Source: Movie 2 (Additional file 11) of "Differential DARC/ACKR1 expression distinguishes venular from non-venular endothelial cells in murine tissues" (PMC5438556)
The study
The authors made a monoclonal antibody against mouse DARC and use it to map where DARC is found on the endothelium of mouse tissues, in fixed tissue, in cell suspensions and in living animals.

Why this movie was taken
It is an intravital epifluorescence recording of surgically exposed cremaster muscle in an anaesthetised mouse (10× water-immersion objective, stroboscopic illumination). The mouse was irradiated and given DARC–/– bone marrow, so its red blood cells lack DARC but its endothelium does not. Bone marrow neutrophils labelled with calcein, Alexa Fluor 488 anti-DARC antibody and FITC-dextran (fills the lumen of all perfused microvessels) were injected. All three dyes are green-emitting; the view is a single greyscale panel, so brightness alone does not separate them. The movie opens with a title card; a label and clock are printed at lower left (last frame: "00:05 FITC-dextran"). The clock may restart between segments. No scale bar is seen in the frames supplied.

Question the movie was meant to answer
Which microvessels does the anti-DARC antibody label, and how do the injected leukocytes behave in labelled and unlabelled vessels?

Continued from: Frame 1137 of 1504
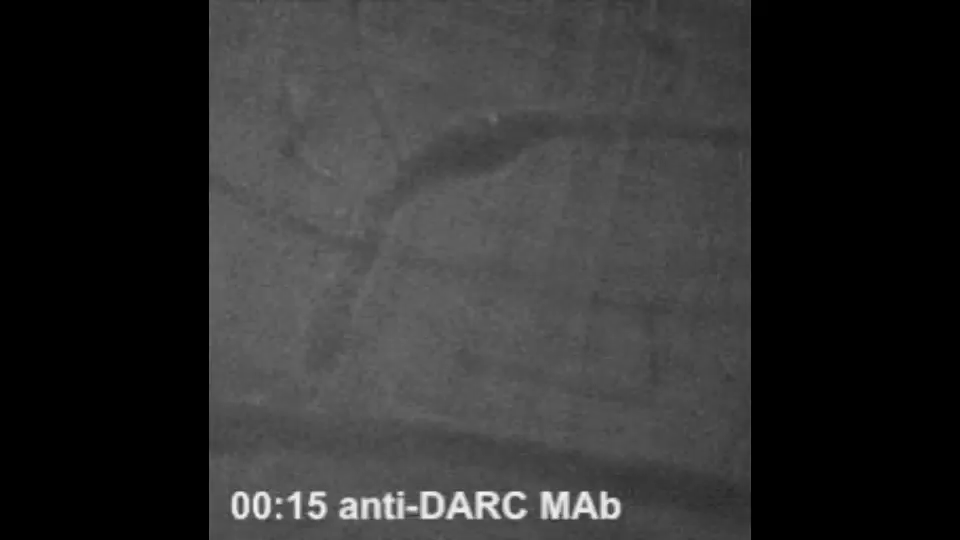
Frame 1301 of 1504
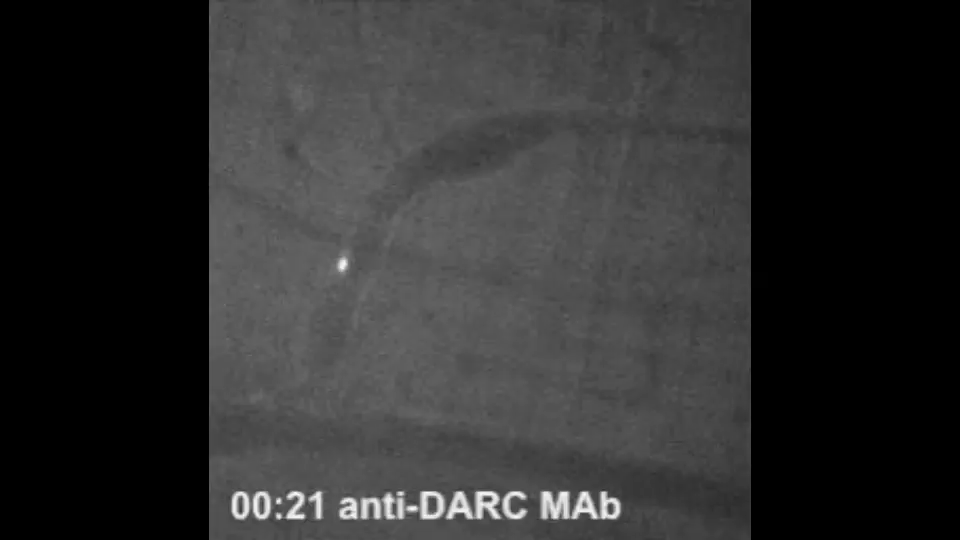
One neutrophil completes its roll through the venule, changing pace with the vessel's width. The cell that crept along the bulge speeds up about eightfold just after 16 seconds where the bulge narrows, passes the tributary's mouth at 17 seconds, and follows the outer wall past the crossing. In the wider lower limb it slows again, to about a quarter of that pace by 20 to 21 seconds, and is last seen near the outlet. Shear probably rises in the narrow stretch and falls in the wide ones, so selectin bonds break sooner and then last longer, although blurring suggests that travel into depth also matters.

Other cells do not bind. Near 21 seconds bright neutrophils sweep through the bend; the one beside the crossing at the end had been at the bulge's upstream end only about a third of a second earlier. The narrow crossing vessel shows neutrophils at 17 and 19 seconds, each in one view. Blurred bodies in the larger vessel near 19 and 20 seconds cannot be joined into one slow cell.

The anti-DARC lines stay on both walls of the lower limb without growing, while the crossing vessel has none. That contrast supports selective venular binding, though no control antibody is shown.

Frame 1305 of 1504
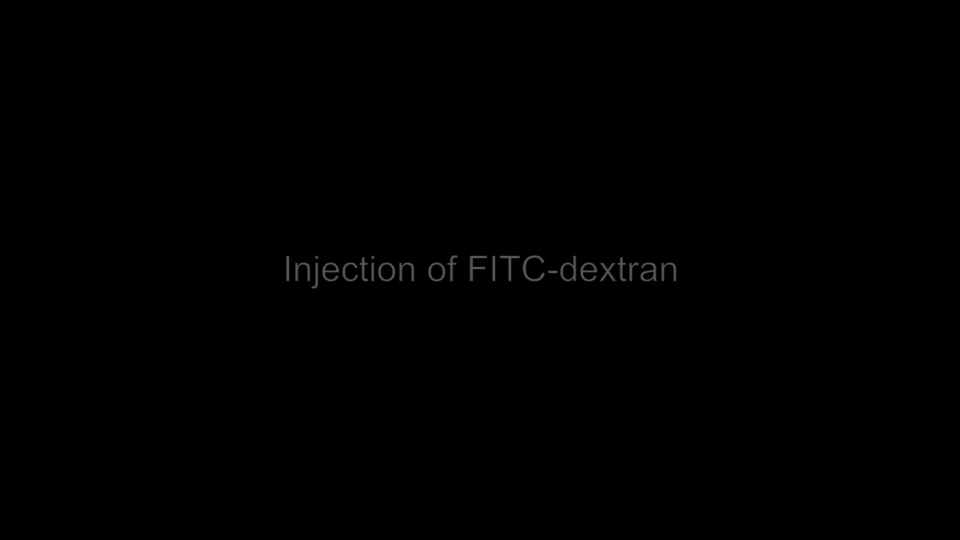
The muscle is out of view while the movie announces FITC-dextran, so neither the endothelium nor any neutrophil can be followed. The antibody segment ends with fair evidence of binding: averaged over its views, thin bright lines follow both walls of the bend's lower limb, with fainter ones along the bulge, and were absent before antibody, while the narrow crossing vessel has none. They are faint in any single view. That pattern suits venular DARC, with Fc capture still untested.

Dextran dissolves in plasma and, if large enough, stays behind intact endothelium, so it should turn every perfused lumen from dark to bright. If the crossing vessel fills, its lack of an antibody edge cannot be blamed on absent flow; the neutrophils already seen passing through it suggest that it will. If recording catches the dye arriving, filling before the bend would support an arteriole. Because the dyes share their emission, bright plasma may hide faint wall-bound antibody, so filled vessels must be compared with the earlier antibody views.

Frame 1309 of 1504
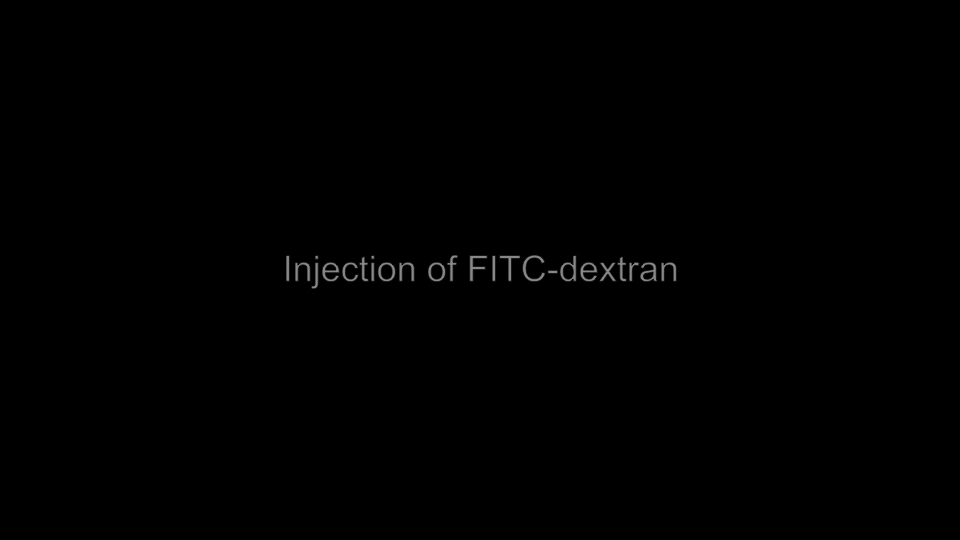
No vessel or neutrophil has returned to view while the FITC-dextran announcement comes up, so the system shows no change, and perfusion of the narrow crossing vessel remains untested.

The dextran could also bear on one alternative left open for the pale edges along the bend, that antibody had leaked through irritated endothelium rather than bound DARC. If the venule wall is leaky, dextran should spread as a haze into the muscle beside it. If the dye stops sharply at the wall, leakage becomes less likely, although a few seconds may be too short to show a slow leak, and dextran and antibody may differ in size. Neutrophils will probably be harder to follow once the plasma around them fluoresces, so a loss of visible rolling cells then should not be read as an end to rolling.

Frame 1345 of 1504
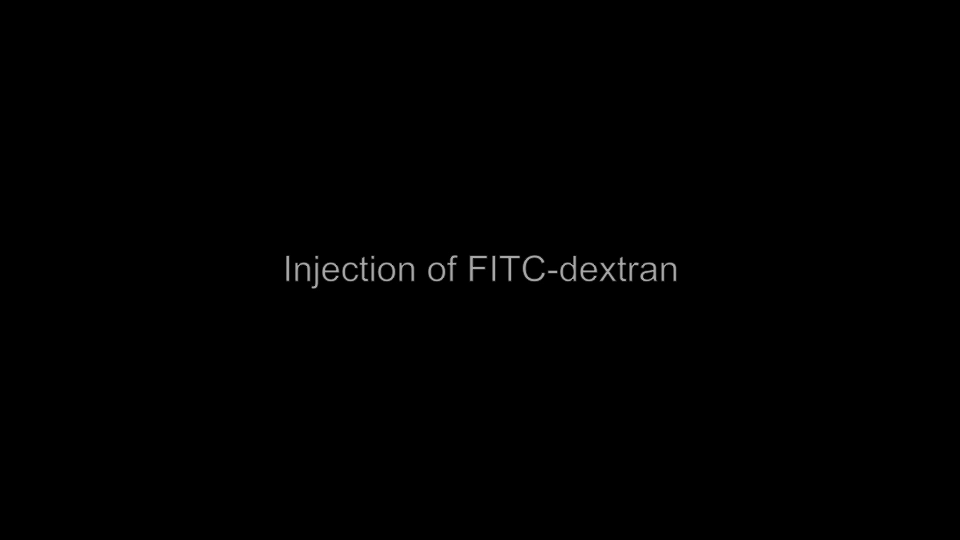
The endothelium and neutrophils stay hidden while the FITC-dextran announcement begins to fade, so no change in the vessels can be reported. The narrow crossing vessel has carried neutrophils, so it had flow, but its plasma filling remains to be seen.

Blood circulates through a mouse within several seconds, so if the recording resumes later than that after injection, dextran will probably already fill every perfused vessel. The order of filling I hoped to use would then be lost, and the crossing vessel would have to be identified by its branching and flow: arterioles split in the direction of flow, whereas venules join. Red cells exclude dextran, so they may help by showing as dark gaps moving through bright plasma, although fast flow could blur them together. Dextran should also expose capillaries among the muscle fibres that were too narrow to stand out earlier. Any that fill without having shown an antibody edge would be consistent with little exposed DARC, although on such narrow vessels a faint edge would be easy to miss.

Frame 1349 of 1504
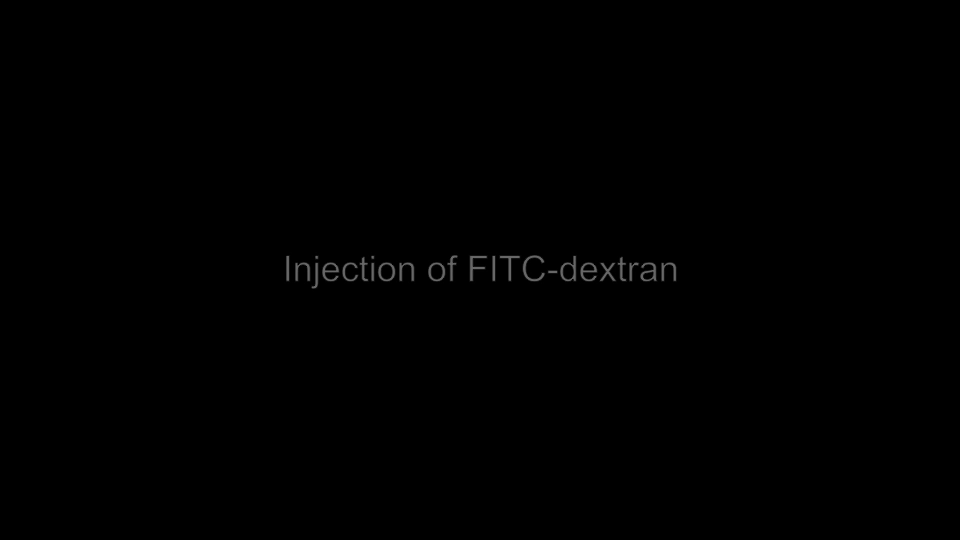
The muscle is still hidden while the FITC-dextran announcement fades, so neither endothelium nor neutrophils show any change.

The earlier return to tissue was a picture fade-in, so vessels that brighten together with the muscle and clock label should not be read as dextran arriving. Real filling would brighten lumens relative to the muscle beside them, probably moving along each vessel with the flow.

Separating lumen from wall may also be hard. In other work, the sugar-rich coat on the endothelium keeps large dextrans a fraction of a micrometre from the cell surface, so antibody on DARC would lie just outside the dextran column. That gap is probably too small to resolve at 10×, and plasma fluorescence could make an unlabelled wall look bright. A bright edge seen only after dextran would therefore not be evidence for DARC.

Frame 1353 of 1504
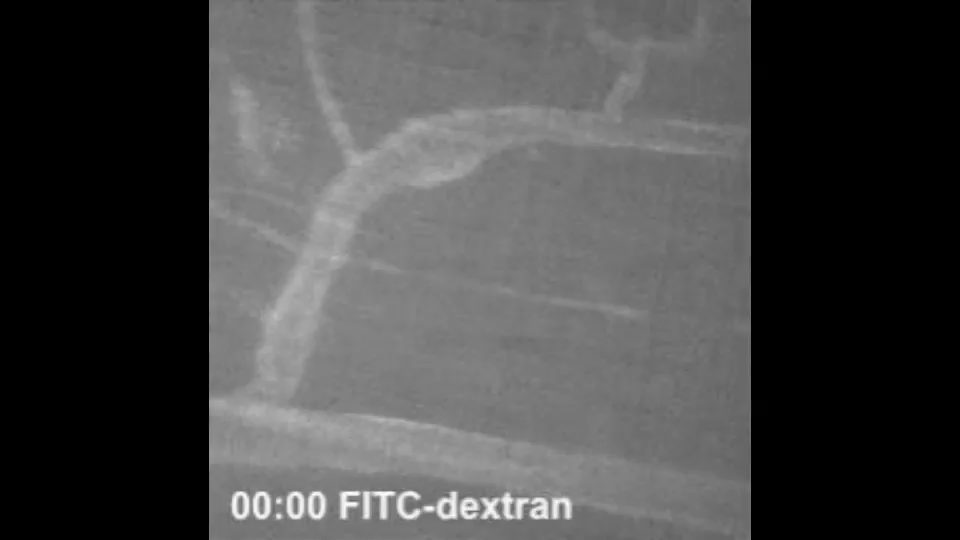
FITC-dextran is already in the plasma when the tissue returns, so the bend, its tributaries and the larger outlet are now brighter than the muscle. This reversal of contrast cannot come from a picture fade-in, but the clock reads 00:00, so the filling order I hoped to use is lost.

The narrow crossing vessel also carries signal, though thinly and unevenly, so it is perfused, as its passing neutrophils already suggested. Absent flow therefore cannot explain its missing antibody edge, and the simplest reading is that its endothelium exposes much less DARC than the venule's. Its faintness probably reflects a thinner plasma column or a deeper position, and depth could also weaken a wall signal.

Brighter lines follow parts of the bend and the outlet's near wall. They could include antibody on DARC, but red cells drift toward the centre of flow and leave a plasma-rich layer at the wall, which would look similar.

The venule's borders show no obvious haze, arguing against marked leakage so far. No neutrophil stands out; the brighter spot at the crossing may be two overlapping plasma columns.

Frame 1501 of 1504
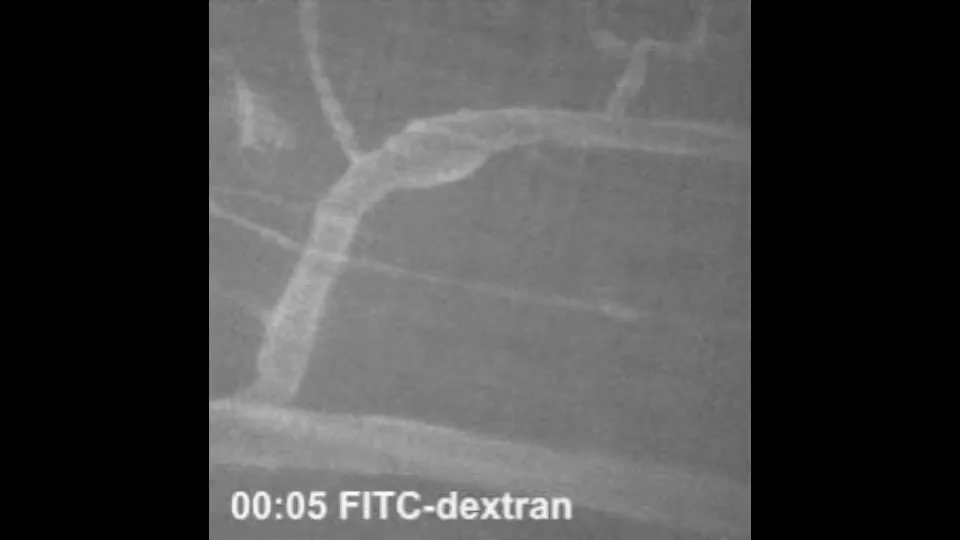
The microvessels stay perfused and hold their plasma, with FITC-dextran signal steady over these five seconds and no haze growing into the muscle. That argues against rapid leakage, though a slow leak could be missed. The narrow crossing vessel keeps its thin signal, patchy in a way that shifts slightly, perhaps as red cells displace plasma. The bright spot where it meets the venule stays put, supporting overlapping plasma columns rather than a neutrophil.

Neutrophils still pass through. One travels the whole bend from late in second 1, taking under a second: it moves fast into the bulge, at only a quarter to a third of that speed along the bulge's outer wall, then fast again to the outlet. That is still far quicker than rolling, so it reflects slower flow in the widened segment or fleeting wall contact. Two bright bodies show once in the larger vessel during second 4, and another crosses the bend near 5 seconds. No cell rolls slowly, but five seconds is short. The cells far outshine the plasma, so I overstated how much dextran would hide them.

Dextran cannot separate plasma at the wall from antibody on DARC. Rolling and arrest occurred in the venule whose walls the antibody had outlined, and never in the perfused, unlabelled crossing vessel; this association does not show that DARC causes it.

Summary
Cremaster venules drain capillaries, and their endothelium can slow neutrophils along its wall, probably through selectins. In the calcein segment, one neutrophil stayed arrested on the outer wall of a venular bend from 00:00 to 00:24. Another rolled toward it in uneven steps, passed it soon after 00:15, sped up, and stalled just below a tributary's mouth near 00:18. A third crept down that narrow tributary, entered the venule near 00:19, rolled several times faster and stalled at the same place. Free cells crossed the bend in under a second. When tissue returned after anti-DARC (clock restarted), the arrested cell was gone and faint lines already outlined both walls of the bend's lower limb, without growing over 21 seconds. One fast neutrophil was captured near 00:06. Another rolled from a side branch along the outer wall to the outlet until 00:21, slowing where the venule widened. FITC-dextran was already present at 00:00 of its segment, filling the bend, tributaries, outlet and, thinly, the narrow crossing vessel. It stayed within them through 00:05, with no visible leak, and neutrophils passed without slow rolling.

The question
The movie answers this fairly well for two vessel types. Averaged views show anti-DARC lines on the bend's walls (frames 763–1300) that were absent before antibody (113–709) and absent from the crossing vessel. Dextran (1353–1501) and more than ten neutrophil sightings show that the crossing vessel was perfused. Rolling, capture and arrest occurred in the bend; the crossing vessel held no cell. The same paired wall lines are clearer in the study's skin recording. This supports venular DARC marking the segment where leukocytes interact, but as an association: rolling preceded antibody and nothing blocked DARC. The lines are faint, focus and depth may differ between vessels, and few cells, one field and no control antibody limit the conclusion. The larger vessel, probably a collecting venule, briefly held one cell at its wall.

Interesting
1. The crossing vessel's dextran column is less than half as wide as its dark profile in both earlier segments, while the venule's column slightly exceeds its dark profile. The vessel may have constricted, as an arteriole could, or its dark profile may include a muscular wall. Low to moderate confidence, since focus may differ. Test: track diameter in one plasma dye throughout, adding a vasodilator and smooth-muscle labelling.

2. The outer wall of the bulge brakes neutrophils: one arrested there, two crept there and then sped up roughly eight- to tenfold beyond it, and even a fast cell in dextran slowed to about a quarter to a third of its speed. Widening probably lowers shear and lengthens selectin bonds. Moderate confidence in the pattern, low in mechanism; travel into depth could contribute. Test: flow mapping and three-dimensional tracking with blockade of P-selectin or β2 integrins.

3. The venule's dark profile pinches at its outlet (677), but dextran fills the outlet at nearly the limb's full width. The pinch is therefore probably a shallower red cell column or vessel overlap rather than a valve, unless the vessel changed between segments. Low to moderate confidence. Test: confocal imaging of endothelium and red cells together at the outlet.

